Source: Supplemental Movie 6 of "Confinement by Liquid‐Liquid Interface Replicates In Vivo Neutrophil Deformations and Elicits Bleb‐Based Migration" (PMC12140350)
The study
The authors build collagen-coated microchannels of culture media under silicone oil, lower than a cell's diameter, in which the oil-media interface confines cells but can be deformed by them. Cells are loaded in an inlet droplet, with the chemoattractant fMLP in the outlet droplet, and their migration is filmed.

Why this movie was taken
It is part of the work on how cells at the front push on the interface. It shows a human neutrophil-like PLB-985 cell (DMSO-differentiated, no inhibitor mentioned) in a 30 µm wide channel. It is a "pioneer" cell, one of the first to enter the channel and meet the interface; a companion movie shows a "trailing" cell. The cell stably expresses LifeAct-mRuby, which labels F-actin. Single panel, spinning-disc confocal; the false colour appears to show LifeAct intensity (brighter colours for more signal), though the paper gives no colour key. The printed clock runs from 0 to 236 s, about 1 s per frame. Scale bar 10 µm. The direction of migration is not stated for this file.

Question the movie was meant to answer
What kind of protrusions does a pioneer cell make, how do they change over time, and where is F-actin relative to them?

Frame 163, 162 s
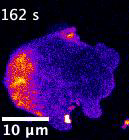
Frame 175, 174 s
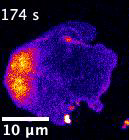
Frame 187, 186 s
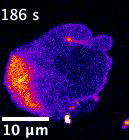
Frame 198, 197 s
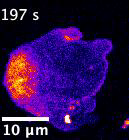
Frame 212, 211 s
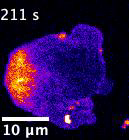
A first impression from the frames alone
A straight F-actin cable spans a bleb's base and shortens as the bleb collapses. Seen: by about 182-188 s the old F-actin patch is joined to a straight LifeAct band some 4-5 µm long that crosses the bleb's base as a chord and does not follow its curved margin. By 197 s it is about 3 µm long, and by 202 s it has become a compact patch while the bleb loses reach. Inference: the straightness and shortening suggest a bundle under tension that closes the bleb's neck like a drawstring, unlike the usual basal cortical lines that fade in place. Compaction, depolymerisation from one end or a sheet seen edge-on could look alike, and myosin is unlabelled.

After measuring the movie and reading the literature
Actin band under a bleb shrinks with it
In one withdrawing bubble-like protrusion of one neutrophil-like cell, a straight actin band at its base shortens, but the protrusion starts to shrink first, so the band looks more like its actin floor than a drawstring pulling it shut.

The cause cannot be tested here: there is one bleb event in one cell, with no myosin label, membrane marker, z-stack or cut. What can be tested is whether the band is real and whether its shortening leads or follows the bleb.

A bleb is membrane pushed off the actin cortex by pressure. The old cortex usually fades as a scar while new cortex forms under the bulge, and contraction of the new cortex pulls the bleb back. The first reader proposed an actin cable that closes one bleb's neck like a drawstring.

The band is real. After decoding the colours, a ridge straight to about half a pixel runs from a bright patch on the upper flank toward the notch with the next bleb. It grows from about 3 to nearly 5 µm, holds near 4.7 µm to frame 187, and is 2.3 µm by frame 198. The patch stays put through frame 201, so the far end is what retreats.

The drawstring reading does not fare well. The far end follows the bleb's edge (Spearman 0.96). Repeated with several thresholds, bleb area and edge start to withdraw at frames 182-183.5, and the band at 186-187 in 7 of 8 variants; one variant gave 182 and no lag. Signal per unit length stays nearly flat, unlike a synthetic contracting bundle of conserved material. Against a purely dissolving band, band plus patch lose only 6% to frame 199. The bleb's collapsing wall condenses into the same spot, and one channel cannot separate the two.

The simpler reading is that the band is the bleb's floor. Its far half lies on the cell margin that existed before the bleb, though its near half does not. A forerunner joins the same patch and notch in the previous cycle, and the whole bleb wall brightens as it shrinks. That the lower wall adds to the old cortex is inference.

Of four basal lines inspected in this cell, this one shortens clearly, one forked line compacts in a similar way, and two do not. None of four other movies shows a matching chord, and only Movie 7 has comparable blebs, at coarser scale. In the passages read, the paper does not describe it; Figure 6E shows the same cell near 22-25 s, with a cortex line under a new bleb, and the S11 image could not be opened. Nearest is the Dictyostelium scar. What remains new is small: one basal line that strengthened and lasted instead of fading.

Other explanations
1) Tensile drawstring (about 12%). For: straight, anchored at the patch, shortens with the bleb; band plus patch nearly constant to f199; one of 8 timing variants gives no lag. Against: withdrawal begins about 3 s earlier in the other 7; per-length signal does not rise as in the conserved control. A band pulling isometrically before shortening is not excluded. 2) Disassembly from the far end (about 12%; may coexist with the floor reading). For: per-length signal nearly flat, like the end-loss control. Against: per-length local signal does rise, by about a quarter from f188 to f197, and the patch gains. 3) Reeling of band actin into the patch (about 8%). For: patch gains 855-938 counts while the band loses 1300-2100. Against: the collapsing bleb wall enters the same box. 4) Focus or display artefact (about 3%). Against: no spliced frames and a ridge over more than 15 frames.

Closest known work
Nearest: PMC5532237 (opened), Dictyostelium blebs leave the old cortex as an F-actin scar that is degraded while new cortex forms; myosin II at the new cortex can retract blebs. Same: actin line at a bleb's base. Left as new: in one event the line brightens, lasts and shortens with the retracting bleb. PMC4632591 (opened): model in which re-formed cortex contracts and possibly thickens during retraction; no patch-anchored basal band in the passages read. PMC3989058 (opened): review; contraction of new cortex drives retraction, actin brushes at germ-cell bleb necks. PMC7588466 (opened): actin-rich structures at bases of forming blebs in zebrafish germ cells, with retrograde flow. PMC8253594 (abstract only): cofilin-1 at leader-bleb necks.

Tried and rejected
Band-plus-patch sum as a conservation test: nearly constant to f199, which goes against pure disassembly, but the collapsing bleb wall enters the patch box, so it cannot decide. Fixed-axis signal after f197: the structure rotated off the axis, so a ridge-following measure with synthetic controls was used. Ridge ends at f183-187 in a check (up to x=101) and f181-188 in a check run into the shoulder bleb. One timing variant (threshold 16, full window) put band onset at 182.25, against my reading; kept and reported. Neck width: not measurable once the shoulder bleb filled the notch. Movie 7 too coarse for a chord; Movie 2 carries no time course.

